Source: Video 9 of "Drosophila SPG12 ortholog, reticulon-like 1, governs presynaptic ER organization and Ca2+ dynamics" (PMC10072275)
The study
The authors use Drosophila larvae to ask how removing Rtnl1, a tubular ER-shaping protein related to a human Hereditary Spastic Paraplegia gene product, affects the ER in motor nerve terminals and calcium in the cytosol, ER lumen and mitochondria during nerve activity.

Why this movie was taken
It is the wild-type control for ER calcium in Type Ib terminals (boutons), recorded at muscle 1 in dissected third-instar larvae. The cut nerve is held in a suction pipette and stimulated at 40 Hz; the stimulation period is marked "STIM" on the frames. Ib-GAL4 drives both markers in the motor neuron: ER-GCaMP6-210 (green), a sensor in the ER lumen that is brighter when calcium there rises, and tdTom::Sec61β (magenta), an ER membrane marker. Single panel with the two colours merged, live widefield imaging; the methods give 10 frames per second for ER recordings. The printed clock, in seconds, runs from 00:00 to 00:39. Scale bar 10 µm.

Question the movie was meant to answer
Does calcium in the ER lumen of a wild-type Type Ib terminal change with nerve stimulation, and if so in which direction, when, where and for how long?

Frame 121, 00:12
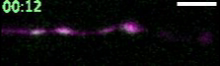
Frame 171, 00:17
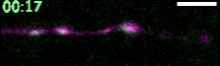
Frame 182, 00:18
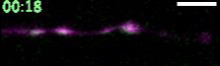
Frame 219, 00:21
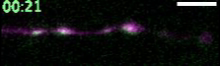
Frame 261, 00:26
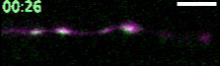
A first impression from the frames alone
A two-second train leaves the ER lumen loaded for at least 27 s with no sign of recovery. Frames: ER-GCaMP6-210 rises during STIM, reaches a plateau by about 00:24 and stays there to 00:39, while tdTom::Sec61β is level or fading in the same swellings. Established knowledge: a low-affinity sensor should unbind calcium quickly, and cytosolic calcium after a short train normally clears within seconds. Inference: the ER may settle at a new pump-leak balance and so act as a lasting record of recent firing that could change the next response. Slow recovery of luminal signals has been described before in these neurons, so the unusual part is a plateau with no measurable decay. Slow focus shift makes the late size uncertain.

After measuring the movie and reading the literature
ER calcium stays high after brief nerve firing
After two seconds of nerve stimulation the calcium sensor inside the endoplasmic reticulum of one fly nerve ending stays bright to the end of the 39-second recording, as the paper itself plots for many larvae; an earlier paper with the same sensor reports a slow return to rest, sometimes over minutes.

What would decide the cause cannot be run: there is no unstimulated ER movie, no pump block, no inert lumenal marker and no recording beyond 39 s. What follows is therefore a description plus a best reading.

When a fly motor nerve ending fires briefly, calcium leaves the cytosol within seconds, but some appears to enter the endoplasmic reticulum (ER). The first reader noticed that the ER signal in Video 9 never came down after a two-second train. That is correct: 3 of 3 named swellings, and 7 of 7 regions measured, end above baseline with no significant decline in frames 240-400. The named swellings finish 53%, 67% and 85% up while the ER membrane marker falls 6-18%.

How strong is 'no recovery'? Artificial decays with time constants up to 120 s were detected in the whole-terminal green trace; 300 s was not. Using only the last 12 s, or the small swelling alone, the limit is only about 120-130 s. The green/red ratio is weaker still for this purpose, since red itself falls. Bleaching may be hiding further uptake, and focus adds to the signal in two distal regions.

None of the three other independent ER recordings shows a significant decline, but only the wild-type Is one, V7, has a large gain. One mutant ends only 7-10% up, and one region of four in the other ends below baseline. The cytosolic movie recovers almost fully, matching full recovery in about 12-14 s in Fig. S10.

This is already in the paper. It calls the response strong and sustained, cites this movie, and plots the mean, the single larvae and the comparison with cytosol. The earlier sensor paper reports slow return to rest, in some cases over minutes, and says the signal did not always return during recordings. Ordinary uptake followed by slow loss is the best reading (about 88%); the uptake and leak mechanism is inferred. A permanent new set point is unlikely (4%), and any effect on the next response is untested.

One small feature remains. In 2 of 7 regions the signal sags near 17 s before rising to the plateau, without a matching red dip; 0 of 4 regions in V7 do this. It comes from one compressed movie and is only a lead.

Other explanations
(1) A new stable set point or lasting record: 0.04. For: the green slope is not different from zero in 3 of 3 named swellings. Against: return over minutes in PMC7438849; a decay of 300 s or more cannot be told from flat. (2) Focus or movement as the main cause: 0.04. For: red gain and narrowing in the distal regions, slight sharpening of the largest bouton. Against: onset at STIM; red falls in the three named swellings; centroids shift by at most about 1 px. (3) Bleaching, sensor photophysics or pH as the main cause: 0.03. Bleaching lowers signal; pH is untested. As a contributor, bleaching balancing further uptake is likely: the paper's bleach-corrected mean keeps rising. (4) Display or compression as the cause of the rise: 0.01; display scaling probably alters its size.

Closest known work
PMC10072275 (opened, source): same result, same cell type and stimulus, plotted for 16-18 larvae; nothing is left as new in the main claim. PMC7438849 (opened; text only): nearest earlier paper, same ER-GCaMP6-210 sensor, 2 s trains; peak five or more seconds after stimulation, slow return 'in some cases over minutes', signal 'not always returning to baseline during our recordings', effects may 'endure well beyond the original train'. Differs: its Figure 2 shows a Type Is neuron at muscle 6/7. PMC10467020 (opened): evoked ER rise in rat hippocampal boutons; persistence not examined in the passages read. De Juan-Sanz et al. 2017: cited by these papers, not found by search, so a lead only. Left over: the two-phase sag in 2 of 7 regions of one movie.

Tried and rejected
Repeated or spliced frames: none found. Saturation: none in V9. Green background varies by about 3 units; the plateau survives subtraction. Movement: at most about 1 px in the named swellings. Reading the plateau as a true steady state: not testable here, since tau of 300 s or more looks flat. Comparing movie percentages with the figures: rejected, because V7 gives about +100% while WT Is traces at 40 Hz in Fig. S11A stay below about 0.2. Two-phase filling as a general feature: rejected, 2 of 7 regions in V9 and 0 of 4 in V7.

